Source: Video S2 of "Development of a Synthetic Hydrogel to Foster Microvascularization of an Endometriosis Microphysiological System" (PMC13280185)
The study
The authors design a fully synthetic, peptide-modified PEG hydrogel, crosslinked with an MMP-degradable peptide, and test how human vascular cells, macrophages and endometrial cells behave in it inside PDMS microfluidic devices.

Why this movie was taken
It belongs to the endometriosis lesion model. Patient-derived endometrial epithelial organoids (about 100 µm across at loading, 3 per µL of gel), patient-matched endometrial stromal cells and commercial GFP-labelled human uterine microvascular endothelial cells are mixed in the gel precursor and injected into the central gel channel (1.8 mm wide), flanked by two media channels and bordered by posts. The serpentine-loop device is under continuous pumped flow (1 µL/s) in mixed endothelial/organoid medium with 10 nM estradiol; these cultures ran about 6 days. The frames are a single greyscale view that looks like transmitted light, with no visible fluorescence. Frame interval, total time and scale bar are not given; many frames are repeats. The match to this experiment is inferred from the file name and image content.

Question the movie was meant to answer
How do the organoids and the surrounding cells behave over time when cultured together in this gel?

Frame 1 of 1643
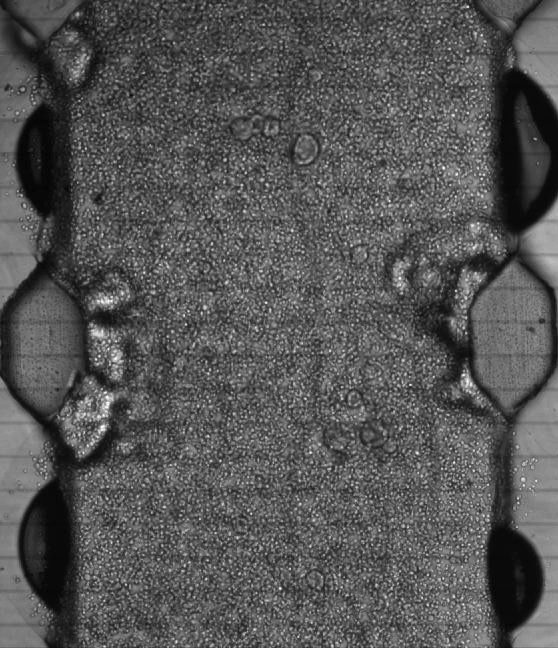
This is a freshly assembled model of an endometriotic lesion, in which three human cell types share a gel that they must remodel to move through. Endometrial epithelial organoids should be closed, polarised epithelial sheets around a lumen. Stromal cells normally spread, pull on matrix and secrete MMPs and growth factors, while uterine endothelial cells can elongate and join into vessel-like networks. PEG itself offers cells little to hold, so adhesion depends on the grafted peptides and spreading on cleavage of the MMP-sensitive crosslinks. The experiment asks whether the cells open this matrix, organise around the organoids and change them under flow and estradiol.

For now the cells look unspread: the gel is densely packed with small round single cells, with no protrusions or networks resolved, as expected soon after encapsulation. Stroma and endothelium cannot be told apart without the GFP signal. A few scattered organoids stand out as smooth, rounded bodies, some with a clear rim suggesting a cystic epithelium, and their size fits the roughly 100 µm at loading. The cells are largely confined between the posts, with few in the media channels. The irregular bright patches beside the posts are probably gel defects or trapped pockets rather than organoids, and the dark-edged domes at the gel border are probably bubbles, which could locally hinder medium exchange.

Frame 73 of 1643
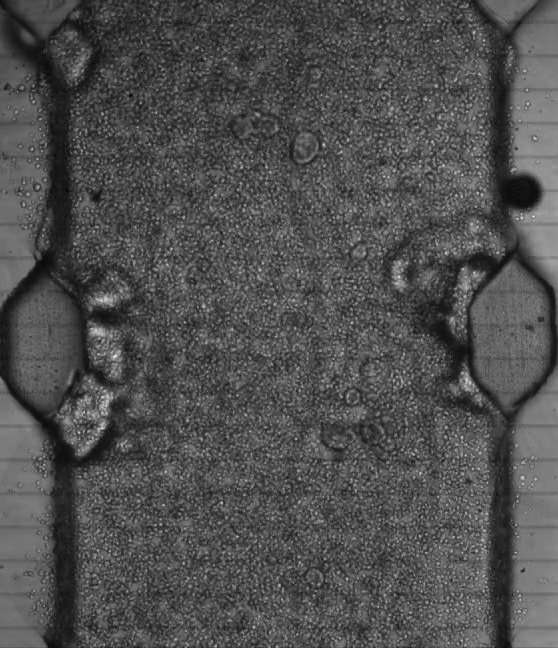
The culture is gaining fuller access to its medium while the cells still seem to be in the slow phase before spreading. The domes at the gel border shrink steadily; three disappear and the largest is reduced to a small sphere. This supports the bubble reading: the gas is probably dissolving into the medium and the gas-permeable PDMS. As these barriers recede, medium can touch more of the gel edge, which should even out the supply of nutrients and estradiol to nearby cells.

Inside the gel, the single cells remain rounded and densely packed, with no resolved protrusions or cords, so the matrix has not been visibly opened. Their bright, refractile look dulls slightly, which could mean early attachment, but a shift in focus or illumination would do the same. The organoids hold their positions and approximate sizes, and the largest keeps its clear rim. The gel edge has not retracted either, so there is no sign yet of stromal contraction.

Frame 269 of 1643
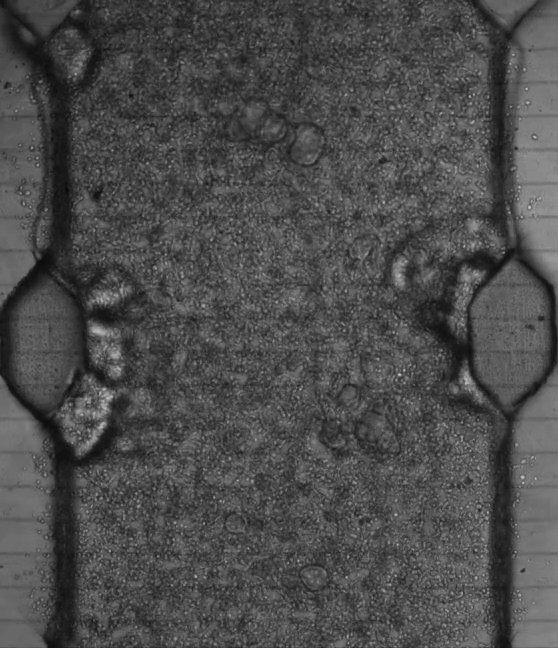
The organoids have begun to expand, so their epithelium is alive and the gel around them is yielding. The rimmed cyst in the upper gel widens gradually by roughly a quarter to a third, its neighbouring cluster swells into several rounded lobes that now nearly touch it, and a lower organoid also enlarges. Keeping smooth, closed outlines suggests swelling cysts rather than epithelial cells invading outward. The epithelium is probably pumping ions and water into the lumen while proliferating, with MMP cleavage helping to make room; transmitted light cannot separate these contributions, and focus may exaggerate some edges.

Meanwhile the surrounding single cells lose their crisp, round, refractile look and blend into a mottled, finely streaked texture. This strengthens the case for early attachment and spreading, probably by stroma, endothelium or both, though no cords or vessels are resolved. A first few cells in the media channel beside the upper gel do the same: most round ones stay where they settled, while late in the interval slender bodies extend among them, so that floor can also be gripped. The gel border holds, so contraction remains undetectable. The last bubble disappears early, removing that barrier to medium exchange.

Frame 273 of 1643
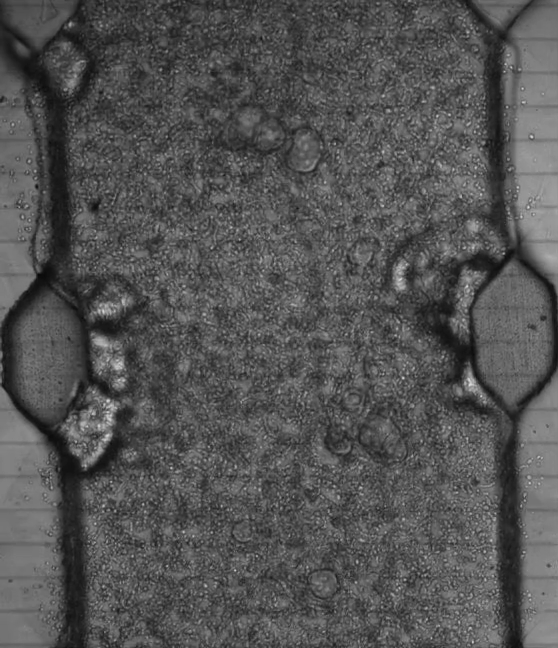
The tissue shows no clear new growth or remodelling over this short interval. The posts, gel borders and organoids all turn together by about one and a half degrees, so the device was probably re-seated or the imaging field realigned; this is not stromal cells dragging the organoids or contracting the gel. Once the turn is allowed for, the organoids keep their spacing and the gel stays attached to its borders.

The epithelial cysts remain closed and smooth, with no visible buds or collapse, so their earlier expansion is holding. One small cyst in the middle of the gel, near the post defect, now shows its rim more clearly while another farther down looks fainter, which fits a slight change in focal plane better than growth or shrinkage. The surrounding cells keep their mottled, finely streaked texture, consistent with early spreading, but still no cords or vessels are resolved. The round cells in the media channels keep the same arrangement through the disturbance, so most have settled or attached rather than floating free.

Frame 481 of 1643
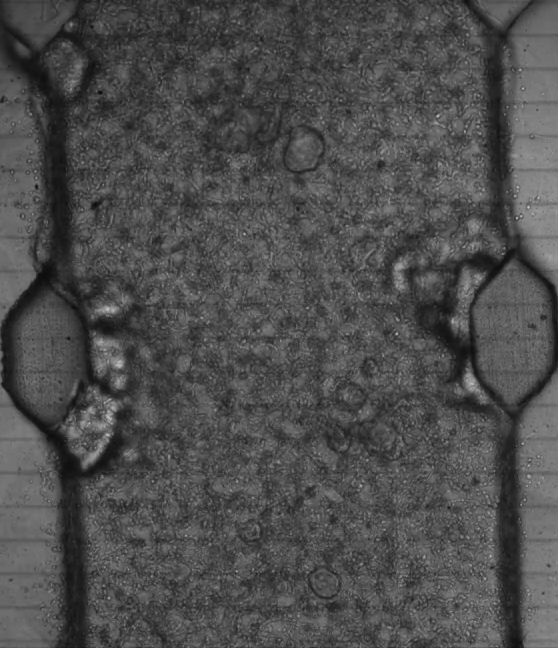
The organoids now follow different paths: some epithelial cysts stay inflated while others lose their smooth, closed shape. The large upper cyst becomes rounder and slightly wider, so its epithelium is probably still sealed and holding fluid. Its lobed neighbour becomes folded and indistinct from about midway through the interval, leaving a curved strand beside the cyst. The small cyst near the post defect also shrinks to a crumpled remnant, and the larger lower organoid's wall becomes hard to follow, though part of its rim remains. A leaking epithelium or traction from surrounding cells could deflate a lumen, and epithelial cells may also be spreading into the gel. Focus drift probably contributes, but the changed shapes beside a crisp cyst argue against focus alone. The earlier expansion therefore did not last in every organoid.

Around them, the single cells form a coarser, more streaked texture with fewer round profiles, supporting continued spreading and local matrix opening. No continuous vessels are resolved, and the gel remains attached at its borders, so any contraction is local.

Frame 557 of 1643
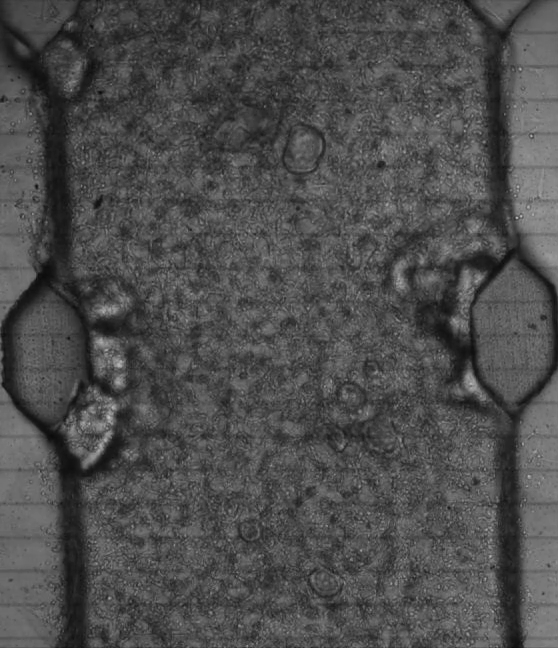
The culture has largely settled into the divided state seen before, with sealed cysts persisting beside organoids that have lost their shape. The large upper cyst keeps a continuous rim and nearly constant size, so its epithelium is probably still holding luminal fluid. Its outline becomes slightly squarer, perhaps because neighbouring cells or gel press on it unevenly.

Its collapsed neighbour does not reinflate. The curved strand beside the cyst gradually fades, leaving a dark, ill-defined patch, which could be compacted epithelium or epithelial cells mixing with stroma. The lowest cyst stays closed but gains an inner contour and looks a little flatter, possibly early wall folding. Because a smaller ring above it looks rounder and clearer over the same interval, a focus shift may explain part of both changes.

The surrounding cells stay dense and streaked, slightly softer in detail, with no resolved cords or vessels. The gel borders hold, so stromal traction, if present, still produces no bulk contraction.

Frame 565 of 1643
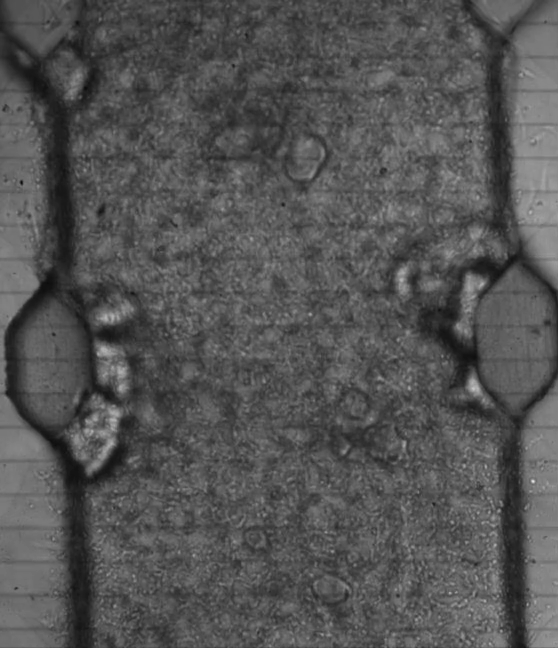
The culture shows no clear growth, collapse or migration here. Posts, gel borders and organoids shift together while fine detail softens, so the chip was probably moved and refocused, perhaps during a medium change. The large upper cyst keeps its closed outline and nearly the same size. Its paler interior and softer rim fit the new focal plane better than any change in luminal fluid, so its epithelium still appears sealed. The collapsed neighbour stays a dark, ill-defined patch.

The lowest cyst loses its inner contour as the focus changes and again looks like a plain oval, which weakens my earlier suggestion that its wall was folding.

The surrounding cells look blurrier, but this cannot be read as further spreading, and no cords or vessels are resolved. The gel stays attached at its borders, so there is still no bulk contraction. Round cells in the media channels look fainter, but the ones that can still be made out keep their places, so defocus rather than washing away is the likely reason. Slender profiles beside the upper gel border persist through the disturbance, as cells spread on the channel floor would.

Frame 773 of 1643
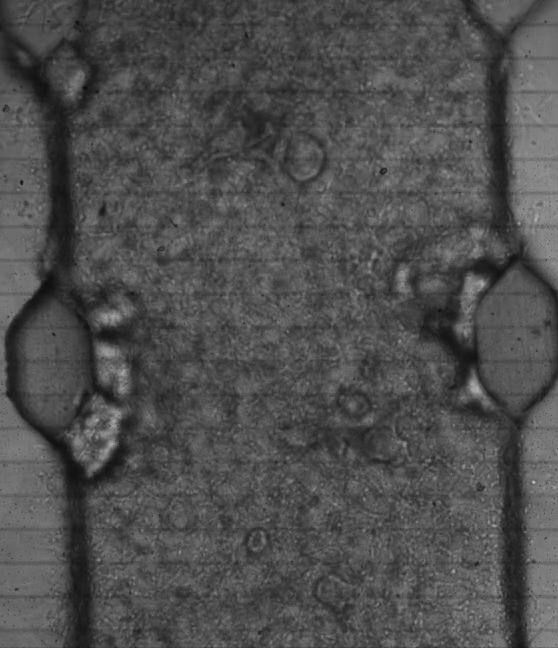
The organoid that collapsed beside the large upper cyst is being drawn into a compact, fibrous-looking structure. Its dark patch condenses gradually, while curved strands sharpen and seem to converge between it and the cyst. They could be folded epithelial wall, or stromal cells aligned under tension; without markers I cannot choose. Their return means the strand I described as fading was probably partly lost to focus.

The large cyst rounds off at nearly constant size, so its epithelium is probably still sealed and under mild luminal pressure. The lowest cyst takes the other path: its smooth oval gives way to a faint, irregular outline with a tail-like extension, suggesting collapse or local outgrowth. Two small rings nearby become crisper, so a focus shift contributes, but their persistence shows that some closed epithelia remain.

The surrounding cells look less granular throughout, but this whole interval is softly focused, so it says little about further spreading, and no vessels are resolved. The gel stays attached at its borders, so any traction acts locally.

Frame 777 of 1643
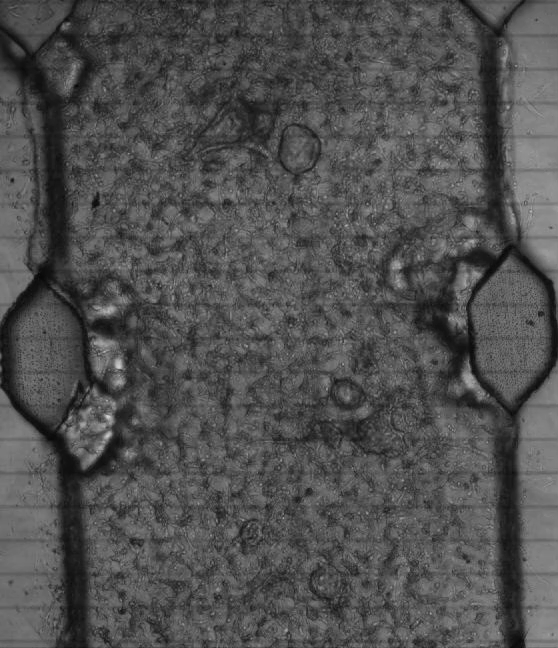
The tissue itself probably changed little here, but a refocus and small shift of the chip reveal how far the cells have remodelled the gel. Posts and organoids sharpen together between neighbouring views, so this is not sudden growth. The single cells now resolve as irregular, branched profiles that touch in a coarse mesh, which supports spreading and matrix opening, probably with MMP cleavage. No lumens can be seen, and stroma and endothelium remain indistinguishable, so I would not call the mesh a vessel network.

The collapsed organoid is a folded, angular body drawn out into tapering strands. That shape suggests tension from attached cells, while the sealed cyst beside it keeps a thin, continuous, slightly angular wall. The lowest cyst again shows a rounded wall over most of its outline, so it has not simply collapsed, but a dark patch still sits where its tail was; something may be gathering or growing out at that side. Thin contours now visible outside the upper gel borders could be gel menisci or cell layers; neither indicates bulk contraction.

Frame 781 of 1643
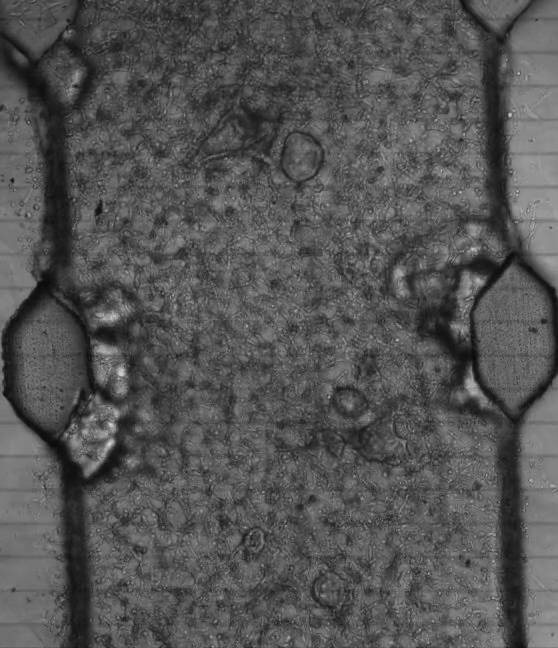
The tissue shows no clear growth, collapse or contraction here. Posts and organoids move together by a small amount while the focal plane changes, so the chip was probably repositioned again. The large upper cyst keeps its size and continuous wall, so its epithelium still appears sealed. The collapsed organoid beside it stays angular and drawn into strands, and the lowest cyst remains rounded. These shapes survive the refocus, which supports them as real differences in organoid fate.

The surrounding cells now show a finer, streaked texture, and the coarse mesh is less distinct. They probably remain spread, but how connected they look depends on the plane viewed, so I would give that mesh less weight than I did. No vessels or lumens are resolved.

The thin contours outside the upper gel borders largely fade, which argues against stable cell layers and fits menisci or a focus-dependent edge. Slender profiles in the adjacent media channel remain through the refocus, which fits cells attached and spread on the channel floor.

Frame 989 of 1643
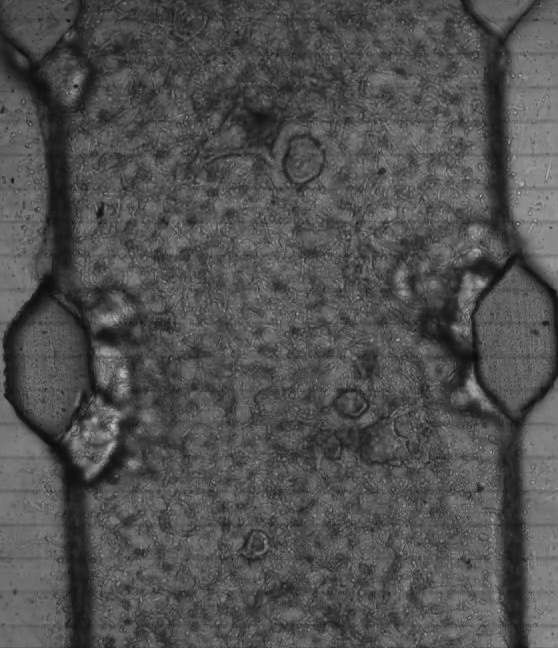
The organoids diverge further: the collapsed epithelium compacts, the neighbouring cyst stays sealed, and the lowest cyst now loses its wall. The dark patch beside the large upper cyst gradually condenses into a denser core, and its angular outline softens. One curved strand still runs toward the cyst and skirts its near side. Pulling by attached stromal cells could gather the folded epithelium this way; accumulating dead cells would also darken it, and without markers I cannot tell which. The large cyst keeps a continuous wall and about the same size, so it is probably holding its luminal fluid rather than pumping in more.

The lowest cyst's wall breaks up on the side facing its dark patch, then around the rest, until no ring is left. The process is gradual, the chip is not disturbed, and the small ring above it stays sharp and widens slightly, so collapse of this epithelium is more likely than focus alone, though slow drift could help hide it. The growing ring shows that a sealed epithelium can still expand nearby.

The surrounding cells stay dense and mottled, with no resolved vessels or lumens, and the gel remains attached to its posts. Any remodelling is therefore still local, around the organoids.

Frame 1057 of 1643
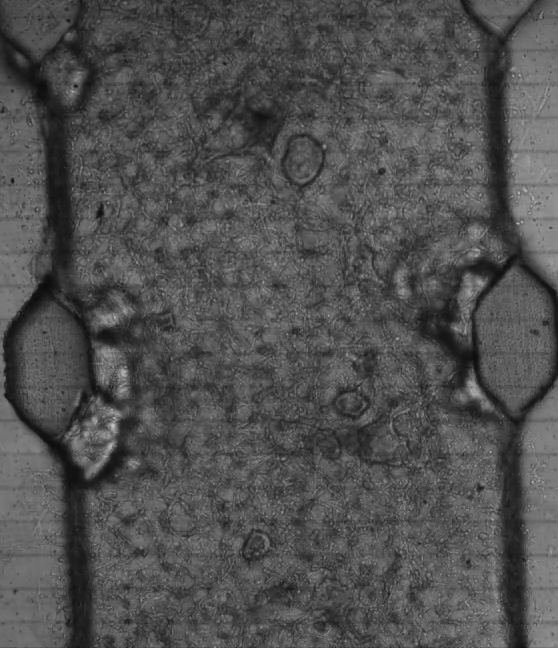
Some cells probably now crawl along the media channels beside the gel. Slender, bright profiles near the upper border change position and orientation from view to view, and several are visible by the end. Loose cells carried by flow would more likely be round or swept away, so this strengthens my earlier suggestion of cells spread on the channel floor. They could be stromal or endothelial cells that left the gel, or cells spilled there at loading; no crossing of the border is seen.

The large cyst becomes slightly taller and smoother, so its epithelium is probably still sealed and holding, perhaps slowly gaining, luminal fluid. The two small rings below it stay closed but become a little flatter or more irregular, which may reflect uneven pressure from neighbours or a focus change. The collapsed organoid keeps its dark core without clear further compaction, while its curved strand fades again, probably partly through focus.

The gel interior stays streaked, with no resolved vessels or bulk contraction.

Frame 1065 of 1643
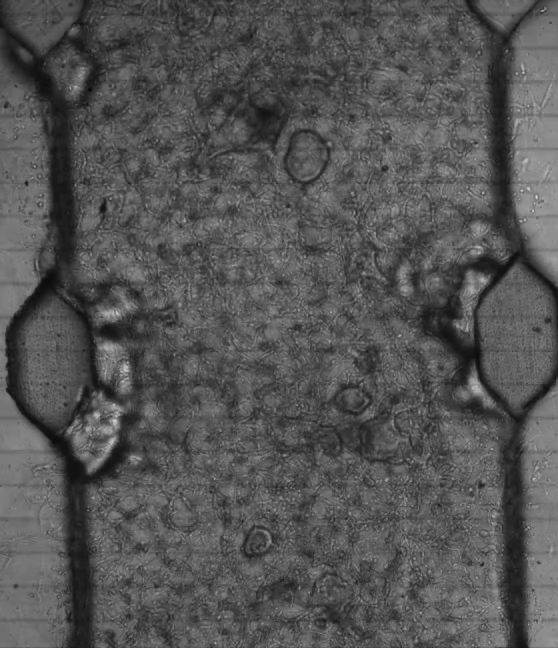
The tissue shows no clear growth, collapse or contraction here. Posts, borders and organoids jump together and then settle as the focus changes, so the chip was probably moved again. The large upper cyst keeps its continuous wall and nearly the same size, so its epithelium still appears sealed. The collapsed neighbour keeps its dark core, and its curved strand comes back into view, confirming that the strand's recent fading was mostly focus rather than loss of tension or tissue.

The lowest small ring looks rounder again, so the slight flattening I attributed partly to pressure from neighbours was more likely a focus effect.

In the media channel beside the upper gel, several slender cells are clearer and remain after the disturbance. Staying put while elongated fits cells attached to the channel floor, although their origin and type remain unknown. The gel interior remains densely streaked, with no resolved vessels or lumens.

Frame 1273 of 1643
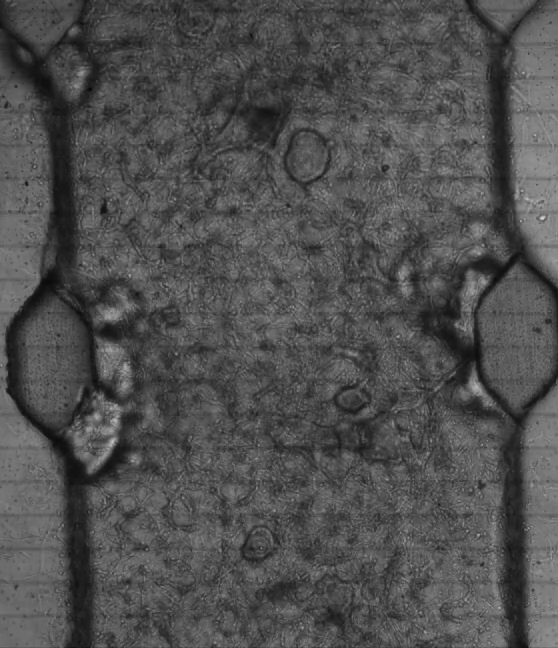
The sealed cysts have begun to enlarge again while the tissue shows longer-range tension lines, the clearest linking a gel defect to the remains of an organoid. The large upper cyst gains nearly a tenth in diameter through the latter part of the interval, and the small lower ring widens by a similar amount, becoming a clear dome. Both keep continuous walls and the chip is not disturbed, so their epithelium is probably secreting fluid or proliferating.

A thin strand appears beside the post and is distinct well within the first third of the interval, then persists toward the small middle cyst. It comes into view soon after the chip was moved, so focus may have helped reveal it, but it then sharpens while the posts stay still. Stromal cells aligning and pulling along a shared line could make it; an endothelial cord or a fold in strained gel could look similar, and no lumen is visible. Faint arcs above that cyst may be wrinkles from the same strain. The cyst stays closed but becomes more angular, with a heavier rim, as uneven pulling might cause.

The collapsed organoid's strands also diverge from its dark core, which fits tethering by surrounding cells. In the adjacent media channel, long slender cells persist and shift position, and one cell near the post turns round and bright at the very end. The gel borders hold, so traction remains local.

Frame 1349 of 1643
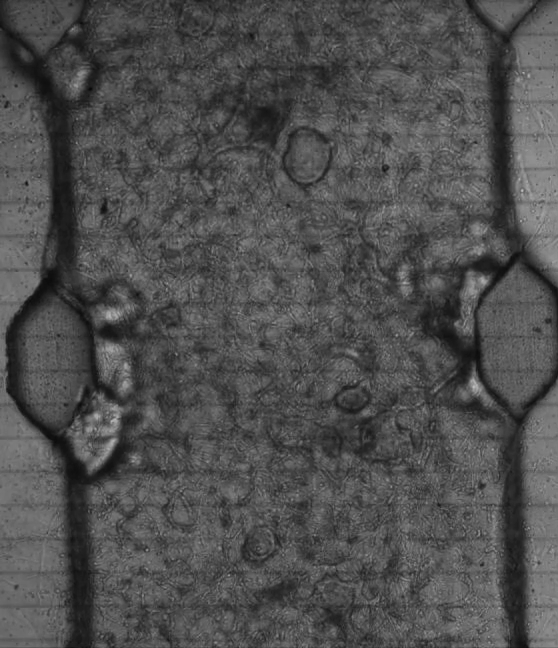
A cell outside the gel divides, and the large cyst keeps growing. The bright rounded cell in the media channel near the post separates into two rounded bodies side by side; the pair then flattens, and slender cells lie nearby. A single cell that rounds up, splits in two and respreads is most simply a mitosis, so at least some of these channel cells are attached, viable and proliferating. Other slender cells persist throughout, and a long, forked one stretches along the gel border in the second half. Their identity and origin remain unknown.

The large cyst gains another few per cent in diameter with a continuous, slightly angular wall, so its epithelium is probably still sealed and unevenly loaded as it expands.

The strand from the post defect becomes straighter and brighter near the defect, but its middle loses definition. Stromal cells could be shifting their pull, or the line may be leaving focus; its incomplete course weakens the idea of a stable cord. The collapsed organoid's upper strand also fades and its core softens, while its curved strand persists. The gel borders hold, and no vessels are resolved.

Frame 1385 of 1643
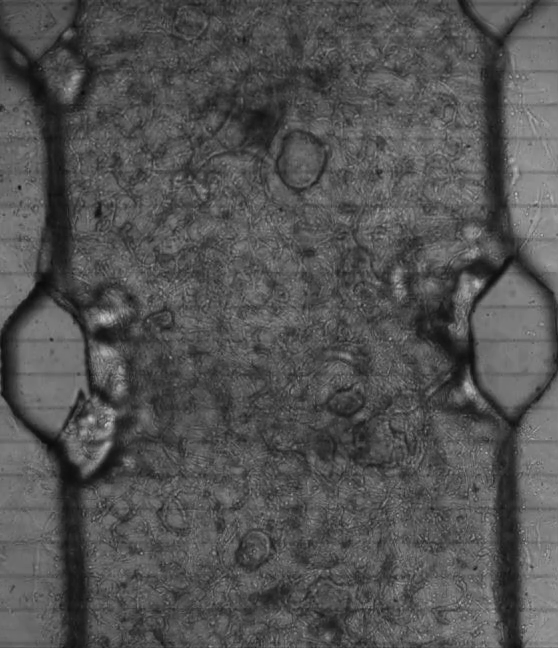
The tissue holds its divided state here, with no clear growth, collapse or bulk contraction. The posts change appearance abruptly at the start and the whole chip shifts slightly, so a new focal plane explains most differences. The large cyst keeps nearly its recent size and its continuous, slightly angular wall, so its epithelium is probably still sealed. The collapsed neighbour's upper strands fan out from its dark core again, so the fading and core softening I noted last time were mostly focus, and the tethering by surrounding cells probably persists.

A small angular ring beside the opposite post becomes sharper in the same step, so this is a clearer view of a body that was already there, perhaps a small, unevenly squeezed cyst. The small middle cyst looks darker and more angular, which could be continued deformation or focus. The tension line stays bright next to the post defect but cannot be followed far into the gel, and it still shows no lumen, so a stable endothelial cord remains unsupported.

In the adjacent media channel, slender cells persist along the border and look clearer, which supports attachment and spreading. Their identity remains unknown.

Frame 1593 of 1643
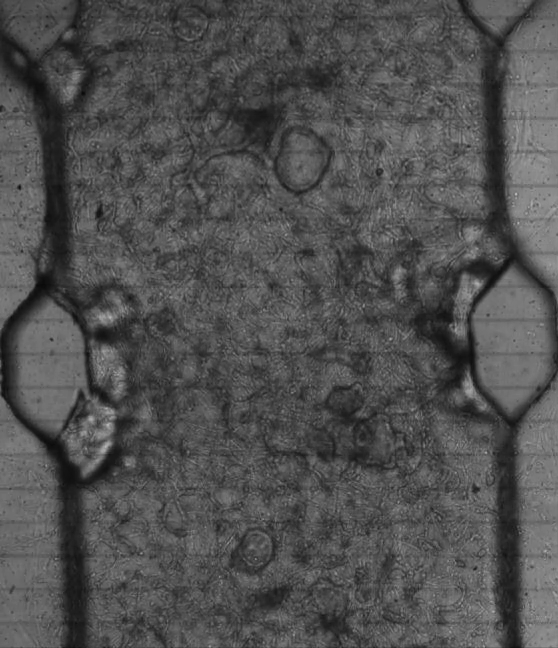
The large cyst continues its slow growth: its outline widens by roughly a tenth while its wall stays continuous, so the epithelium is probably still sealed, with proliferation or fluid secretion expanding it. Its far side briefly draws into a blunt point and then partly rounds off, as shifting traction from neighbours might cause. The posts barely move, although slow focus drift could exaggerate the gain. The small lower ring also stays closed, and its smooth lumen now stands out from an angular, darker base.

The tension line from the post defect is bright through the first half, then dims to a thin dark line without vanishing. The small middle cyst loses its crisp rim and becomes a dark, irregular patch. This could mean partial stromal release and lumen collapse, but the body just below sharpens, so focus may explain both. No lumen appears in the line, so a lasting endothelial cord remains unsupported.

Beside the dark core, the upper strands fade while the curved one becomes a clearer arch. Slender cells in the adjacent channel keep changing position and orientation, consistent with crawling. No vessels or bulk contraction are resolved.

